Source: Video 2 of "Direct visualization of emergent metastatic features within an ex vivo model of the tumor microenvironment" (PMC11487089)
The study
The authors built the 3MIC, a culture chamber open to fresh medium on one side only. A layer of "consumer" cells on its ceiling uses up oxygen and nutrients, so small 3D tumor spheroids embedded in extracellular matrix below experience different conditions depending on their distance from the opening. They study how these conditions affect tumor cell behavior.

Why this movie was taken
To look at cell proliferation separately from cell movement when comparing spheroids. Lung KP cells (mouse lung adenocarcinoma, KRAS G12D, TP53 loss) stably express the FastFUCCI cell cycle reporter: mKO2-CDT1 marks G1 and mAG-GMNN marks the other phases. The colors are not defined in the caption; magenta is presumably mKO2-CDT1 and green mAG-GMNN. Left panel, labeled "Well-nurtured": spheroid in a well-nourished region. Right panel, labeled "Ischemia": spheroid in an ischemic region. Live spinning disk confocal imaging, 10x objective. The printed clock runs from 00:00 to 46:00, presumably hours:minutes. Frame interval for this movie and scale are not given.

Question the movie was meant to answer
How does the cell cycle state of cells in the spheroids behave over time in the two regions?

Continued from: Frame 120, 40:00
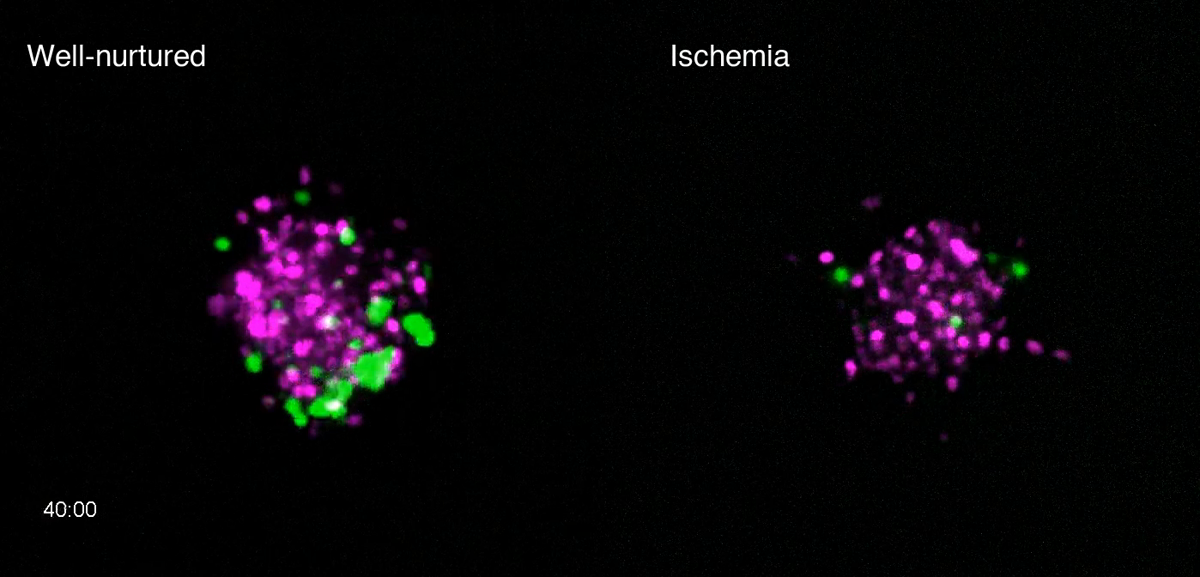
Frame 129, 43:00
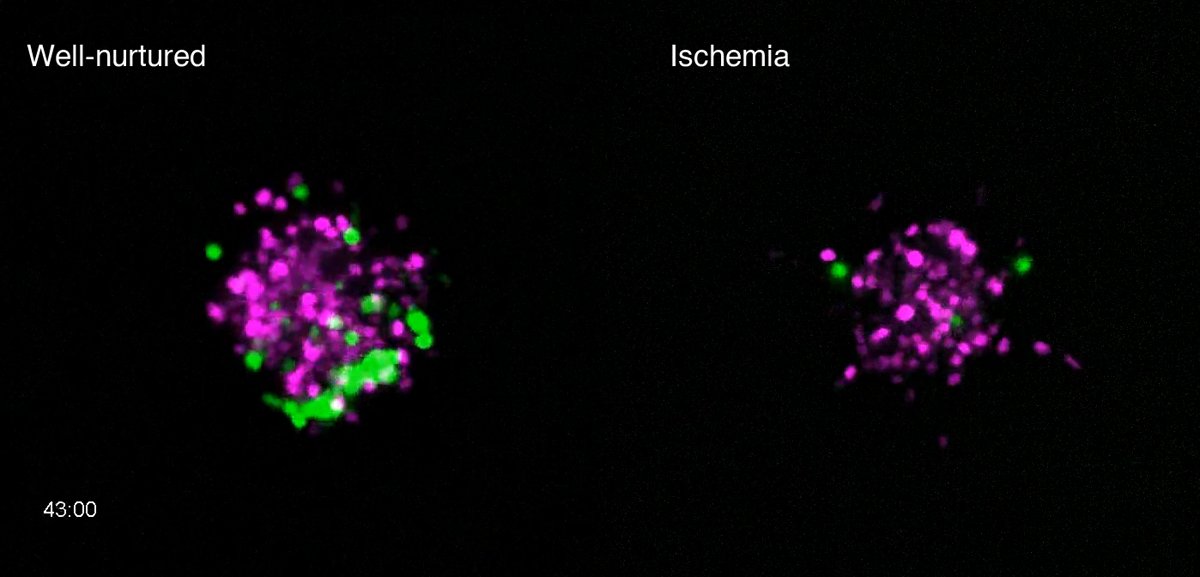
The well-nurtured spheroid keeps its dense lower-rim band of S/G2/M cells and gains another at its outer end. There an isolated G1 nucleus fades in CDT1 as geminin appears at the same spot by 41:00, leaving geminin alone by 42:00. CDT1 destruction at S-phase entry fits well, though an elongated geminin-positive extension from the band also reaches this spot, so replacement is not excluded. On the flank, the inner geminin-positive cell shrinks as mixed signal spreads over it by 42:00-43:00. Geminin loss with CDT1 return would suggest mitotic exit, but no daughters are visible and overlap is as likely. The upper-rim mixed cell becomes geminin-only by 43:00 beside its G1 neighbours, supporting my overlap reading.

The ischemic spheroid holds the same two edge cells in S/G2/M, with no clear new entry, and loses others. Its inner cell drops to about 60% of its 40:00 geminin level by 43:00, and the small nucleus off the upper rim disappears by 42:00-43:00; mitotic exit, arrest with geminin loss, or loss of focus could each explain this. G1 or G0 cells in the file advance farther, the leader elongated at 43:00, as expected of a migrating cell. Movement therefore continues where cycling is scarce.

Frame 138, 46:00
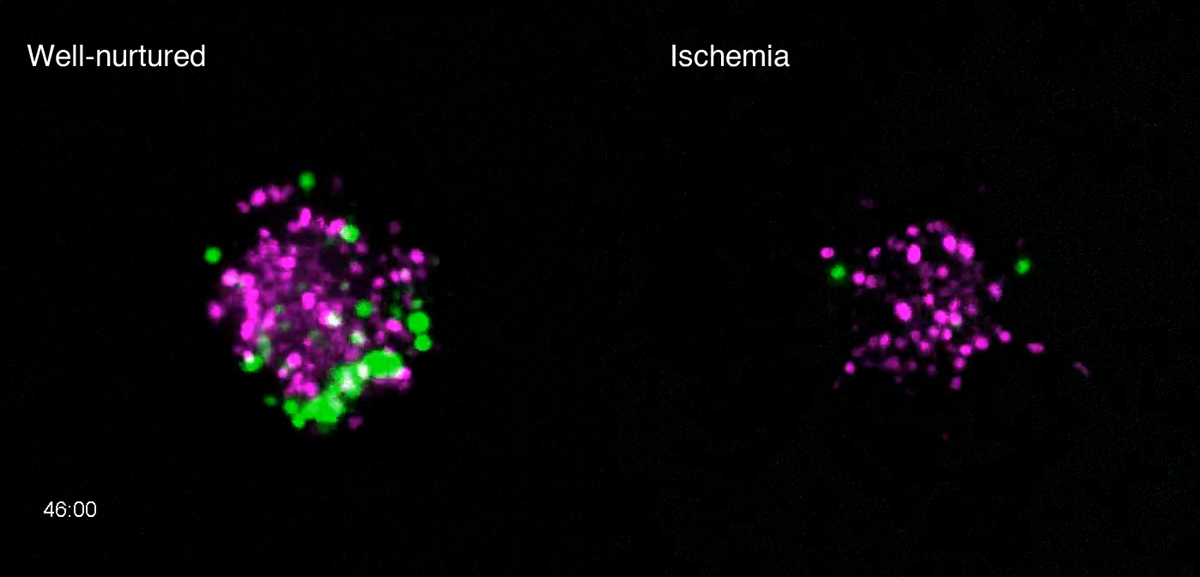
The movie ends with the well-nurtured spheroid keeping many rim cells in S/G2/M, with geminin over about 35% of its labelled area, while the ischemic one remains almost entirely in G1 or G0, at about 7%. On the well-nurtured flank, two geminin-positive bodies form one large round body by 45:00, then separate by 46:00. This resembles mitotic rounding and division, but two bodies existed beforehand and both stay bright, so cells meeting and parting is likelier. The inner flank cell loses its mixed signal by 44:00 and keeps geminin, so the mitotic exit I raised at 43:00 now looks wrong; overlap fits better. The lower-rim band persists, with mixed spots that shift within it.

In ischemia, the same two edge cells retain geminin. The inner cell's geminin keeps falling but leaves a weak mixed trace at 46:00, when that panel is also displayed darker. The dim file leader edges farther outward. Scarce nutrients or oxygen probably hold most cells before S phase without stopping movement; in RPE cells, hypoxia lengthens G1 and leaves many cells non-cycling (PMC7998378). Still, this is one spheroid per region, with no confirmed divisions, and CDT1 cannot separate slow G1 from quiescence.

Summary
KRAS/TP53-mutant tumor cells report cell cycle phase by protein destruction: CDT1 is cleared as S phase begins, and geminin is cleared around mitotic exit. At 00:00 most labelled cells in both spheroids are in G1 or quiescent G0, with S/G2/M cells at the rim, more of them in the well-nurtured spheroid. Its geminin signal then falls to about a fifth by 17:00, and from about 10:00 to 17:00 the ischemic spheroid carries more. From 17:00 the well-nurtured signal rises about twentyfold by 46:00, steeply after 22:00. The clearest case is an isolated cell that loses CDT1 between 19:00 and 22:00 and carries only geminin thereafter. Geminin-positive cells accumulate on one flank and the lower rim, forming a near-continuous band by 40:00, while the interior stays mainly in G1/G0. The ischemic spheroid adds few S/G2/M cells, among them an edge cell that gains geminin from 25:00, and ends with two distinct ones. Both spheroids spread outward to a similar extent; in ischemia the cells that leave are mostly CDT1-positive. Scarce nutrients or oxygen probably restrain S-phase entry there.

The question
Partly answered. Well-nurtured cells shift from mostly G1/G0 towards more S/G2/M, but only regionally at the rim: geminin covers about 19% of the labelled area at 00:00, 5% at 17:00 and 36% at 46:00. Ischemic cells stay almost entirely in G1/G0, at about 9%, 15% and 7%. The gap therefore opens only after about 22:00. The 19:00-25:00 frames best support genuine G1/S crossing; many other mixed nuclei prove to be overlaps. The movie does not show proliferation rates: I saw no confirmed division, and there is one spheroid per region. CDT1 cannot separate slow G1 from quiescence. GFP-type chromophores need oxygen, and hypoxia lowered eGFP signal by about 20% in a day in one cell line (PMC3439463). This could dim new reporter, but an ischemic edge cell still brightened strongly, so maturation was not blocked throughout.

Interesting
1. About two-thirds of the well-nurtured geminin signal lies in one quadrant at 46:00. A local nutrient gradient, matrix contact or freed space could favour entry there. The pattern is clear, the cause uncertain. Test by rotating the chamber opening relative to spheroids, with EdU and hypoxia staining.

2. Some geminin-positive cells persist without visible division. The two at the ischemic edge can be followed for about 20 and 35 hours, and one at the well-nurtured lower edge for nearly 20 hours or more. Long S phase or G2 arrest is plausible in both regions. Confidence is moderate, because hourly frames may miss divisions or identity switches. Test with minute-scale 3D tracking, DNA content and phospho-histone H3.

3. CDT1 signal in the ischemic spheroid falls by about a quarter by 45:00 while the well-nurtured total holds, yet the number of distinguishable nuclei does not fall. The last ischemic frame is displayed darker and exaggerates the loss. Cells may have dispersed, weakened, died or left the focal plane; equal bleaching alone would not explain the difference. Confidence is moderate for the dimming, low for its cause. Test with full-depth imaging, a constitutive nuclear label and a caspase or membrane-permeability reporter.

